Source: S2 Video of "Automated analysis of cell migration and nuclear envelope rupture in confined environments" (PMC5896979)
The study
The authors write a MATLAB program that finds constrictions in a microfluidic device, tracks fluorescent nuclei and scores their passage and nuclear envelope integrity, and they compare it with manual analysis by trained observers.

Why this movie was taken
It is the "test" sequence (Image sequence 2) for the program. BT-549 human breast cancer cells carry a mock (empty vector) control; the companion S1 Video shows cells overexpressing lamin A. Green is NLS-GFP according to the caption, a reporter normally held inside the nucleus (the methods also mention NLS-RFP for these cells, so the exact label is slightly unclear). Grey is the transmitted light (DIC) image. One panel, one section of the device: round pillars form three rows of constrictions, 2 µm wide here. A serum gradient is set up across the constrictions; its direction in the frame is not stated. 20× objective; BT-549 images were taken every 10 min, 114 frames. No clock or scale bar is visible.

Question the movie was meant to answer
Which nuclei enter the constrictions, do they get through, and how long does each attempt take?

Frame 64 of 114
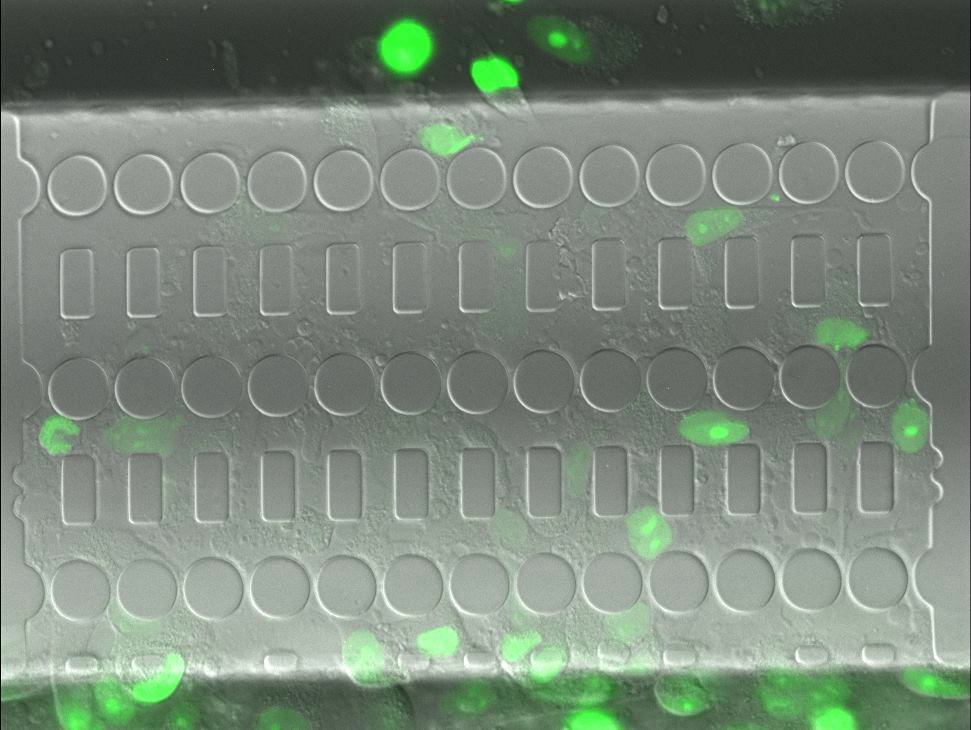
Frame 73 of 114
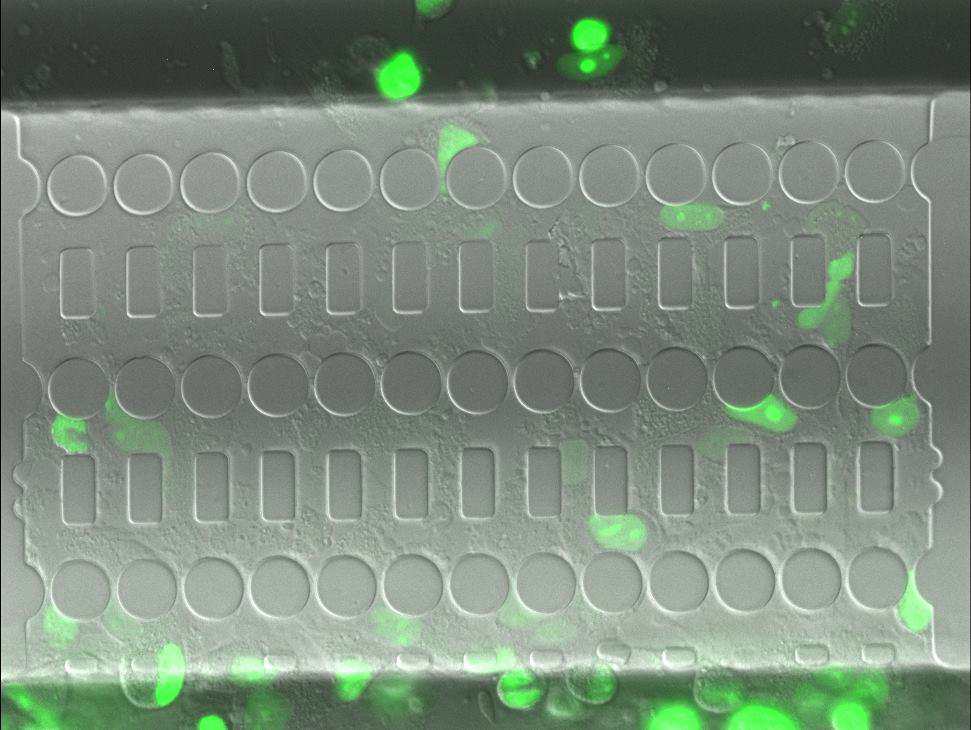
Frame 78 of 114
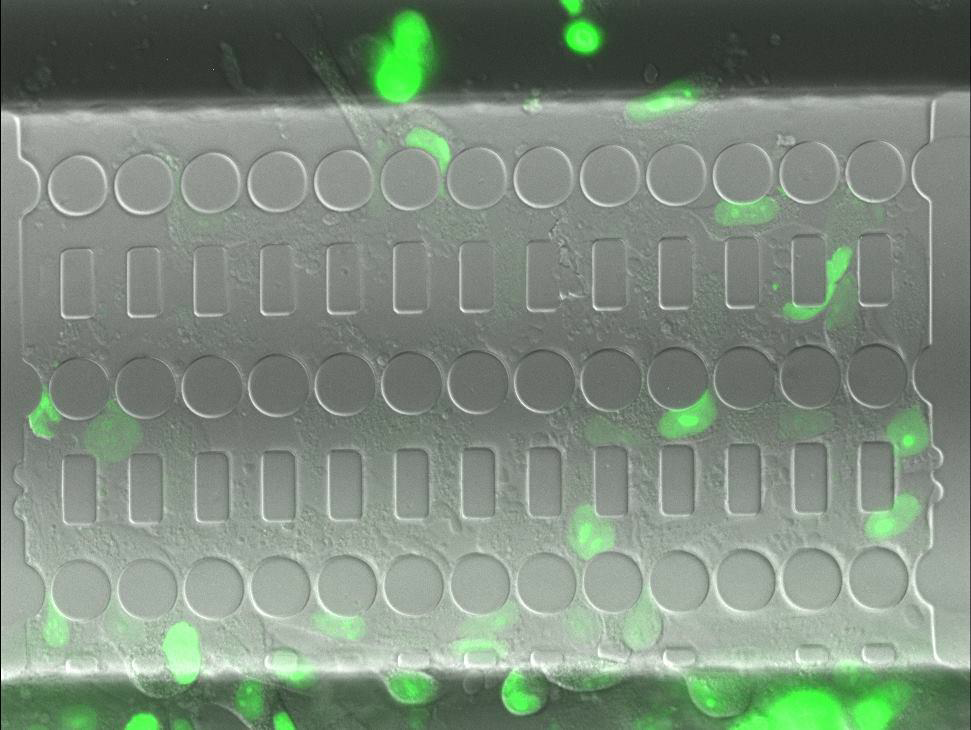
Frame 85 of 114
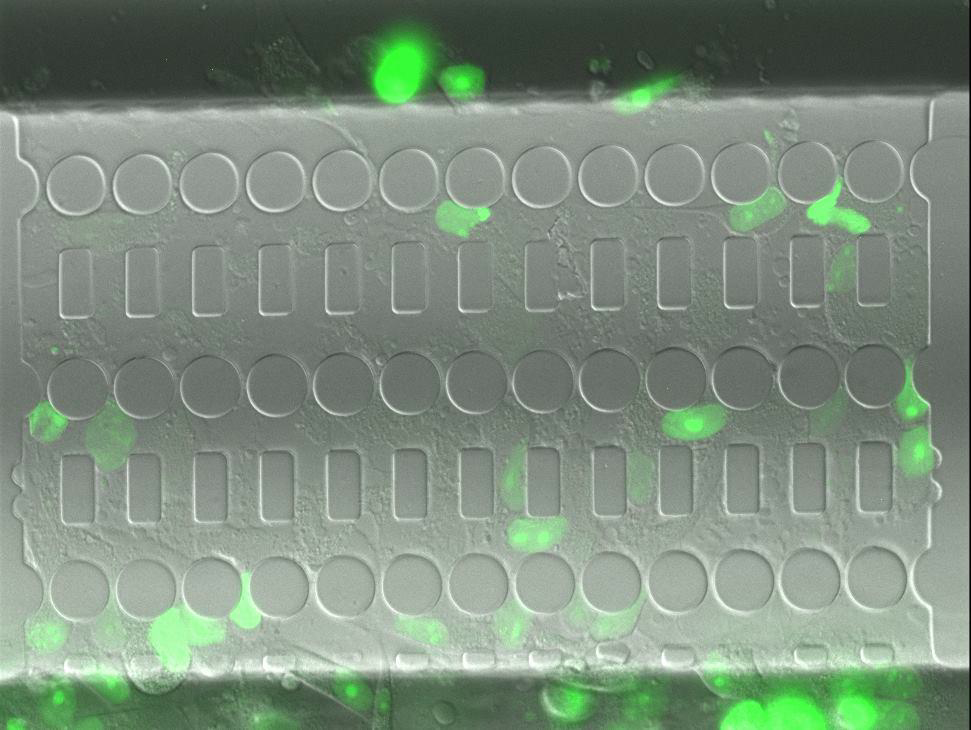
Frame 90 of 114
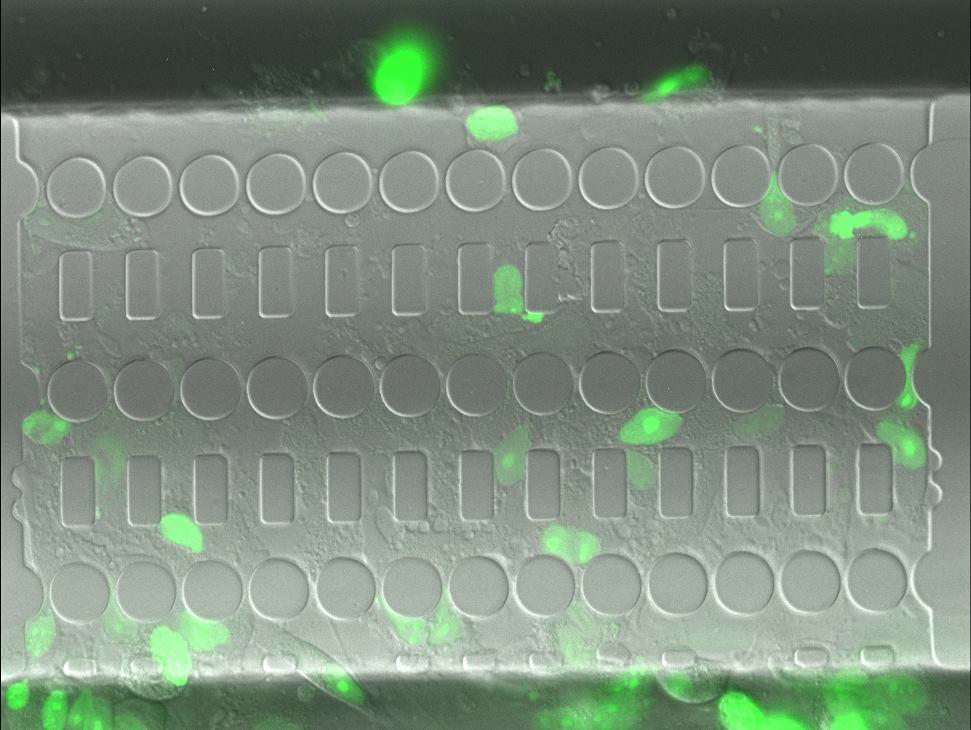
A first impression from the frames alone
A cell whose interphase nucleus failed the gap gets a small, newly formed nucleus across soon after envelope re-formation. Seen: the pale nucleus forms an hourglass in a middle-row gap and recoils (frames 64-73), then rests outside. Its NLS-GFP disperses by frame 90, small importing bodies appear by about frame 107, and one of them lies compact beyond the middle row by frame 114 while others stay behind. Known: a newly assembled post-mitotic nucleus is small and its lamina is still maturing. Inference: nuclear breakdown and rebuilding, probably an uneven division, may give a brief window in which a reduced or soft nucleus passes a 2 µm gap that its parent could not. The products could then end up on opposite sides of a barrier. This is one case, and cell identity across about three hours of dispersed signal is likely but not proven.

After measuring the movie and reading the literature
Stuck cell divides abnormally; one small nucleus passes
In one breast cancer cell, a large nucleus pushed about halfway into a 2 µm gap and slipped back, its contents later dispersed for about three hours (probably an abnormal division), three and then four small nuclei formed, and one of the four, about a quarter of the parent's area, passed the same gap within about an hour.

This rests on one cell, and the tests its explanation needs (DNA, spindle, membrane and lamin markers, and interphase nuclei of equal size) cannot be run on this movie.

The event is real. A pale, large nucleus below the middle row pushed into a 2 µm gap in frames 66-70, got about halfway, and was back by frame 71. It rested outside for nearly three hours. Between frames 88 and 89 its NLS-GFP dispersed in one step, away from the constriction, and stayed diffuse until frame 106, again about three hours. At frame 107 three curved bodies appeared together in a triangle; the right one later became two. One of the four resulting bodies put its tip into the same gap at frame 112 and was clear of the gap centre at frame 113. Crosser plus the body left behind match the pair before crossing (1124 against 1106 px), so it came from this cell. The other three had not crossed when the movie ended.

I read this as a prolonged multipolar mitosis. Three bodies reforming at once are hard to obtain from interphase rupture, and a neighbour that probably did rupture looks different, draining into the gap it entered. No metaphase plate is visible, so this stays an inference. Such divisions are expected: confinement alone produces slow, three-to-five-daughter divisions in HeLa (PMC3382600), and BT-549 is described as having extra centrosomes (PMC3858562 abstract).

Why this body passed is unresolved. It was small (618 px, about 27% of the parent) and formed at the gap mouth, which may be enough. But size is not an absolute barrier: the parent got halfway, and a nucleus of about 2200 px passed the middle row elsewhere. So a later success by chance is also possible. The reader's softness is not measured, three of four sisters stayed behind, and G1 nuclei in HT1080 are stiffer though smaller (PMC6627020). The 10-20 min transit is fast, but points near 20 min are already plotted for this sequence (Fig 5).

The source paper treats mitosis as a false alarm for rupture and shows another dividing cell (S4 Fig); it does not report this lineage. S1 gave no second example, but my automatic search failed its positive control, so that is not evidence of absence. What is new, in print as far as I searched, is one product of a multi-way division passing a gap its parent nucleus had failed. Whether the bodies became separate cells is unknown.

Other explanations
1. A soft-lamina window after mitosis beyond size (the reader's idea): about 0.1. For: crossing 60-70 min after reformation. Against: size differs about fourfold, no equal-sized comparator, 3 of 4 bodies did not cross in the same time, and PMC6627020 measured stiffer, smaller G1 nuclei, though not specifically in the first hour.
2. Interphase envelope rupture with repair and fragmentation: about 0.1. For: NLS-GFP cannot tell the two apart at onset. Against: dispersal outside the gap, about 3 h, then simultaneous curved bodies. The left neighbour (frames 95-99) shows a different look, draining into the gap it entered with a dim outline left; its rupture is itself my inference.
3. The crosser came from another cell: about 0.03. Against: frame-by-frame entry and conserved area.
4. One multinucleate cell, not separate daughters: about 0.4, compatible with the main explanation. Outlines around bodies in frames 113-114 hint at separation only. A pair apparently in one outline passes adjacent gaps together in frames 34-41.
5. Chance: any later attempt might have succeeded, since parent-sized nuclei do pass. About 0.3 and not testable with one event.

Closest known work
Nearest, opened: PMC3382600 (Tse 2012). Same: delayed mitosis, three to five daughters of unequal size under confinement. Differs: HeLa, vertical confinement, no lateral gap, no nuclear passage. What is left as new: one product of such a division passing a gap that the parent nucleus had failed, in one cell.
PMC6627020 (Krause 2019, opened): G1 nuclei smaller and stiffer; G1 cells keep speed in confinement better than S/G2. Same: cell-cycle phase matters. Differs: population data; stiffness is opposite to the 'soft' idea.
PMC5896979 (source, opened): mitosis near constrictions, no link to transit.
PMC3858562 (abstract only): BT-549 harbours supernumerary centrosomes.
PMC4872764 (abstract only): confinement sets the division axis; no gap crossing.
No closer paper in 10 title/abstract searches.

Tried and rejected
Other-cell origin: rejected by frame-rate tracking and area conservation. Drift or splice: small drift. Automatic search for divisions by area loss: it flagged two other places in the main movie (frame 52 at x300 and frame 87 at x805, not inspected) and one in S1 (an ordinary passage), and it missed the known frame 88-89 event, so it fails its positive control and is discarded. Candidate sister pairs at frames 34-41 and 88-95 as extra post-mitotic crossers: already intact nuclei well before crossing, recent division not established. The gap-occupancy scan did not register the frame 112-113 crossing itself, because it fell between frames, so it was not used to compare transit times.

